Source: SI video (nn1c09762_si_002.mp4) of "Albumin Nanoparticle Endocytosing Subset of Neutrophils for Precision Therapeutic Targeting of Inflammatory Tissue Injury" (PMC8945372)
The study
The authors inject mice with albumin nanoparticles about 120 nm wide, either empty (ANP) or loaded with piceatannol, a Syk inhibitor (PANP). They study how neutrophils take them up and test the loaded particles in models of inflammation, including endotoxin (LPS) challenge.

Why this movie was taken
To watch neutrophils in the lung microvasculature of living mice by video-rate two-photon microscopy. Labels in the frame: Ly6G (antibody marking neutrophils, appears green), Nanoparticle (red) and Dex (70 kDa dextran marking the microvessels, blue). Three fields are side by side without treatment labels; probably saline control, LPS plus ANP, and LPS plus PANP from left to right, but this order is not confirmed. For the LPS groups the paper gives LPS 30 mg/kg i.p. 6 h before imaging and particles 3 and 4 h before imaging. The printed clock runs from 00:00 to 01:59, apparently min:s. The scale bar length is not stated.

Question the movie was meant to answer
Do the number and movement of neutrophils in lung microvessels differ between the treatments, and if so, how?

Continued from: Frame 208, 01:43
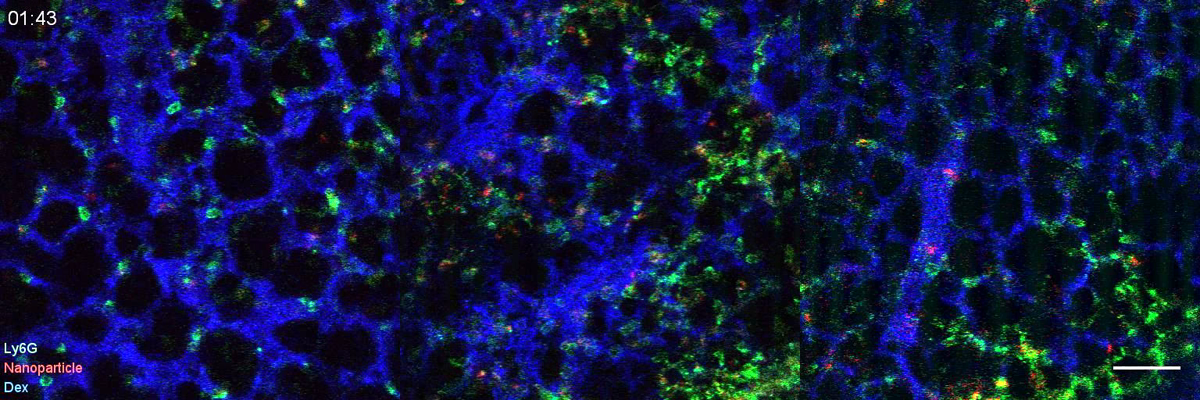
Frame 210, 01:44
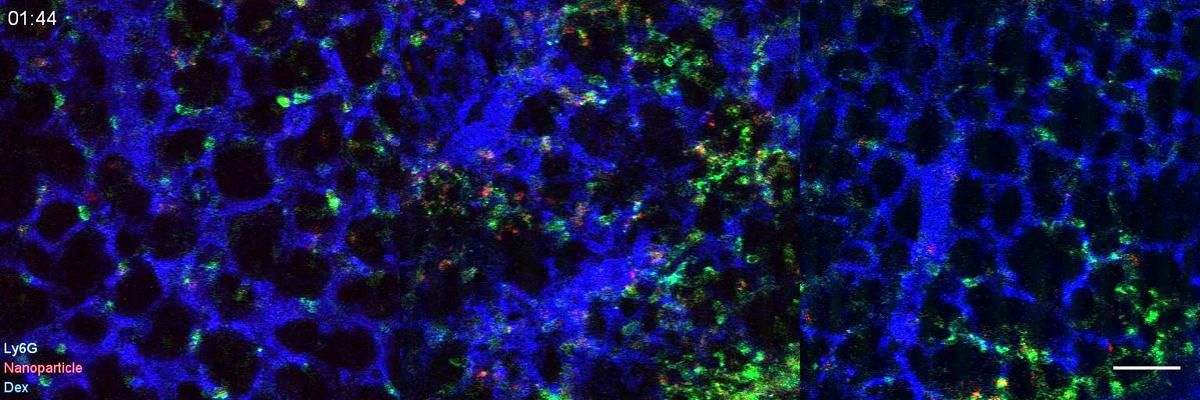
In the left field, a pair of neutrophils lodges in a septal capillary. In about a second, a strongly Ly6G-positive, rounded cell with an elongated cell beside it appears above one alveolus, where only a weaker outline lay at 01:43. The signal is smeared midway, as if the cells were still moving, and the large alveolus below barely changes, so arrival from blood is more likely than a weaker cell coming into focus. One cell stopping in a narrow segment could hold up the next. The resident neutrophil and the cell that has just joined it have not advanced, so they now share one blocked stretch of capillary.

In the right field, the upper particle deposit and the Ly6G ring on the wide vessel weaken in place while signal in the air spaces falls by about half as well. A change in detection therefore explains this better than particle loss or cell detachment. The middle field's septal clusters remain held.

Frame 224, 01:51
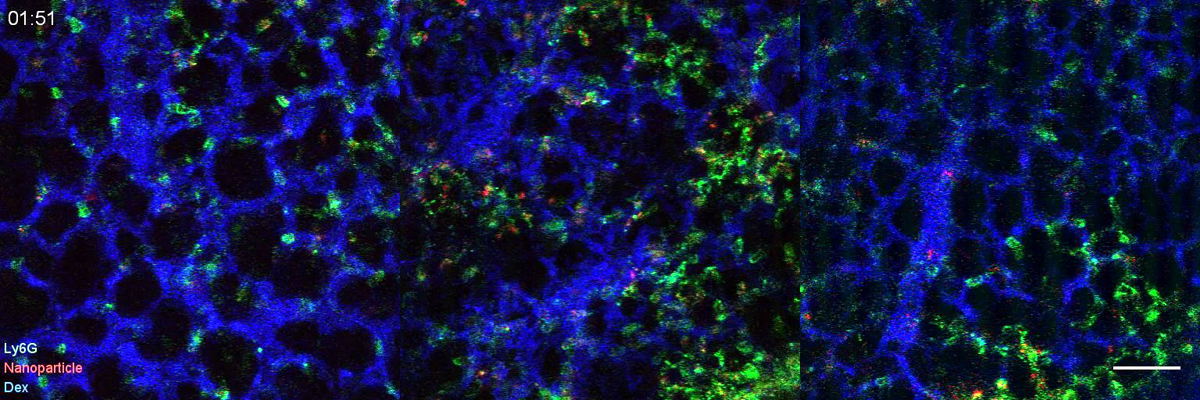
A neutrophil squeezes through a septal capillary in the right field. Near 01:46 an elongated Ly6G cell emerges at the edge of the wide vessel, beside the middle particle deposit. It inches into the adjoining septum, and from about 01:49 to 01:50 it stretches thin, passes around the alveolus, and lodges on the far side by 01:51, about five cell diameters from where it began. The vessel and alveolus stay put, so this is true passage. The cell probably waited at the capillary entrance until it deformed enough to be carried through, then jammed again. Neutrophils in this field can therefore still deform and travel. The upper particle deposit dims and returns at one site, and the main cluster persists.

In the left field, the two neutrophils that lodged side by side part ways: the elongated one is still beside its rounded partner at 01:45 but gone by 01:47, while the partner stays to 01:51 and dims. One cell probably squeezed onward. The resident neutrophil and the cell that joined it stay. A Ly6G ring seen in another septum near 01:51 is probably a passing cell.

In the middle field, the mixed Ly6G and particle patches in the alveolar septa keep their places even as the dextran-filled vessel fades, so these neutrophils are still retained whatever the depth imaged.

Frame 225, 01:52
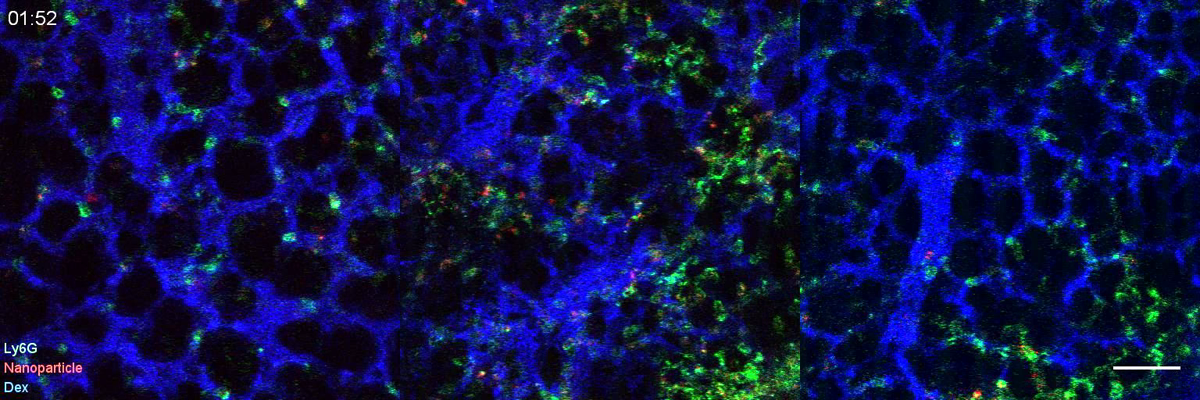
The neutrophils on the wide vessel of the right field stay attached over this half second. The upper particle deposit nearly fades and the middle one persists, while the Ly6G ring keeps the same spacing from that middle deposit, so cell and particles are probably both held at the vessel wall rather than drifting in blood. Dextran looks stronger just as particle and Ly6G signals fall, in the empty air spaces as well, so the change lies in detection and does not show increased perfusion or particle loss. Ly6G still marks the branch above the vessel, where a neutrophil has faded and returned before, so this is more likely the same cell than an arrival. Elongated neutrophils in the nearby septa hold their places, including the one that has just passed around the alveolus, which is now lodged.

In the left field, the Ly6G ring first seen near 01:51 is still in its septum, and a compact neutrophil nearby brightens where weaker signal already lay. In the middle field, the septal clusters stay held. So short a step adds no clear passage or release.

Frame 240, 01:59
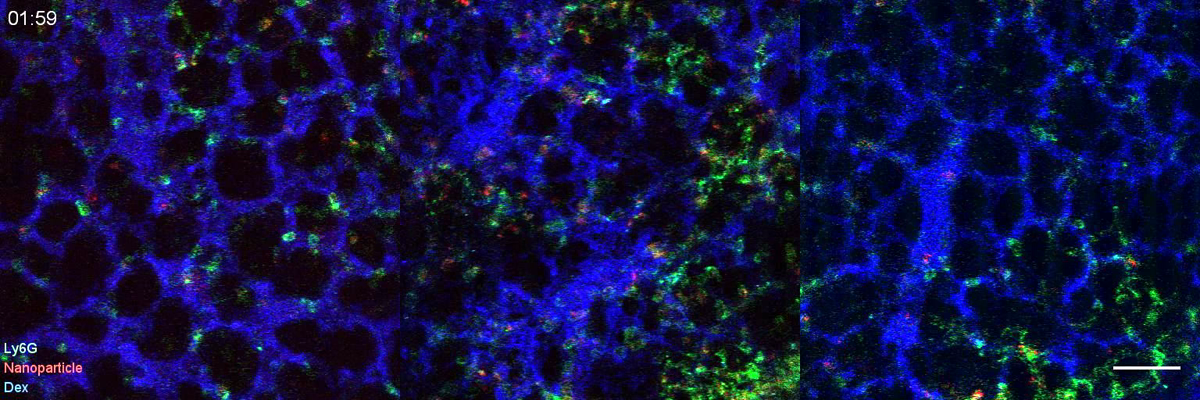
Neutrophils end the recording mostly held in place. On the wide vessel of the right field, the Ly6G ring keeps nearly its spacing below the middle particle deposit for all 7 s, as both shift only slightly. The elongated neutrophil that squeezed around the alveolus by 01:51 stays lodged on the far wall, so a passage can end in a new stop. Particle signal surges at 01:58 even inside air spaces, then falls by 01:59; detection noise explains this better than delivery, though the deposits themselves recur.

In the left field, several lodged neutrophils stay, including the resident and its partner, while the rounded cell left from the earlier pair fades slowly toward 01:59, perhaps slipping out of the plane. The middle field's septal clusters persist, and their particle signal is clearly weaker than at the start while Ly6G is not much lower, which may be bleaching or a change in depth rather than particle loss.

Across the two minutes, the middle field shows dense, lasting retention, the left unequal pauses with probable passages, and the right fewer neutrophils than the middle, with a persistent cluster but also cells that creep along vessel walls and septa. If the probable order holds, that fits less sequestration and looser holding with PANP, but single fields without confirmed labels cannot establish Syk-dependent release.

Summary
Lung capillaries are often narrower than a neutrophil (about 5.6 µm in one mouse study, PMC13419584), so passage depends on how easily the cell deforms and how strongly it adheres. In the left field, neutrophils exchanged with blood in quick stops and hops. One septal junction caught several in turn: about 2 s near 00:18, 11 s from 00:32, and 7 s from 00:54, when the cell then slid along the septum. One resident neutrophil stayed nearly throughout. In the middle field, dense septal clusters kept their layout from 00:00 to 01:59 with particle signal among them, so these cells were retained, by stiffening, adhesion or both. The right field had fewer neutrophils and a persistent cluster, but also slow movement. On its wide vessel, one cell let go at 00:26, probably caught again by 00:27, and crept about four cell diameters before stopping near 01:00. Another lodged in a septum at 00:46–00:47, and one squeezed around an alveolus at 01:46–01:51. Most rapid flicker in the right field followed background in the air spaces, so it reflects detection, not recruitment or release.

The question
Partly. Number differs throughout (00:00, 00:26, 01:07, 01:43, 01:59): the middle field holds about twice as many Ly6G cells as the left, and the right only slightly more than the left. Movement differs too. The left shows abrupt passages (00:54–01:07, 01:42–01:43, 01:45–01:47). The middle is mostly held. In the right, about a fifth to a third of cells followed for 20 s or longer moved more than one cell diameter, against roughly a tenth to a sixth in the middle and a tenth in the left, where fast passages escape such tracking. If the order is saline, LPS plus ANP, LPS plus PANP, this fits reduced sequestration and looser holding with PANP. Neutrophils crawl in mouse lung even at rest (PMC8089477), so creeping is not itself a drug effect. Unconfirmed labels, one field each and depth shifts prevent a treatment conclusion, and no cluster was seen releasing neutrophils.

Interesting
The large Ly6G clusters in the middle and right fields lie where dextran is weak (00:26, 01:43). Neutrophils may plug capillaries and cut local perfusion, or may have entered air spaces. Confidence is low, because one plane cannot separate these. Depth stacks, red-cell tracking and a second dextran injected late would test it.

The middle particle deposit on the right field's wide vessel is not fixed: it creeps more than two cell diameters over the movie, mostly after 01:30, beside Ly6G rings rather than inside them. Another deposit disappears near 00:58. A crawling Ly6G-negative leukocyte, such as a monocyte, may carry the particles. Confidence is high for the movement and low for the carrier; monocyte, CD41 and CD31 markers would identify it.

The repeated captures at one left-field junction suggest that local capillary geometry, not only the cell, sets where resting neutrophils pause. Confidence is moderate, because only one junction was followed closely. Measuring its width and testing whether the same sites catch cells after integrin blockade would separate narrowing from local adhesion.

Particle signal is uneven among middle-field neutrophils (00:00) and fades over the movie more than Ly6G does. Uneven uptake, unequal access, bleaching and depth drift could all contribute. Confidence is moderate for the pattern, low for cause. Sorting high- and low-particle neutrophils and imaging with low exposure would help.

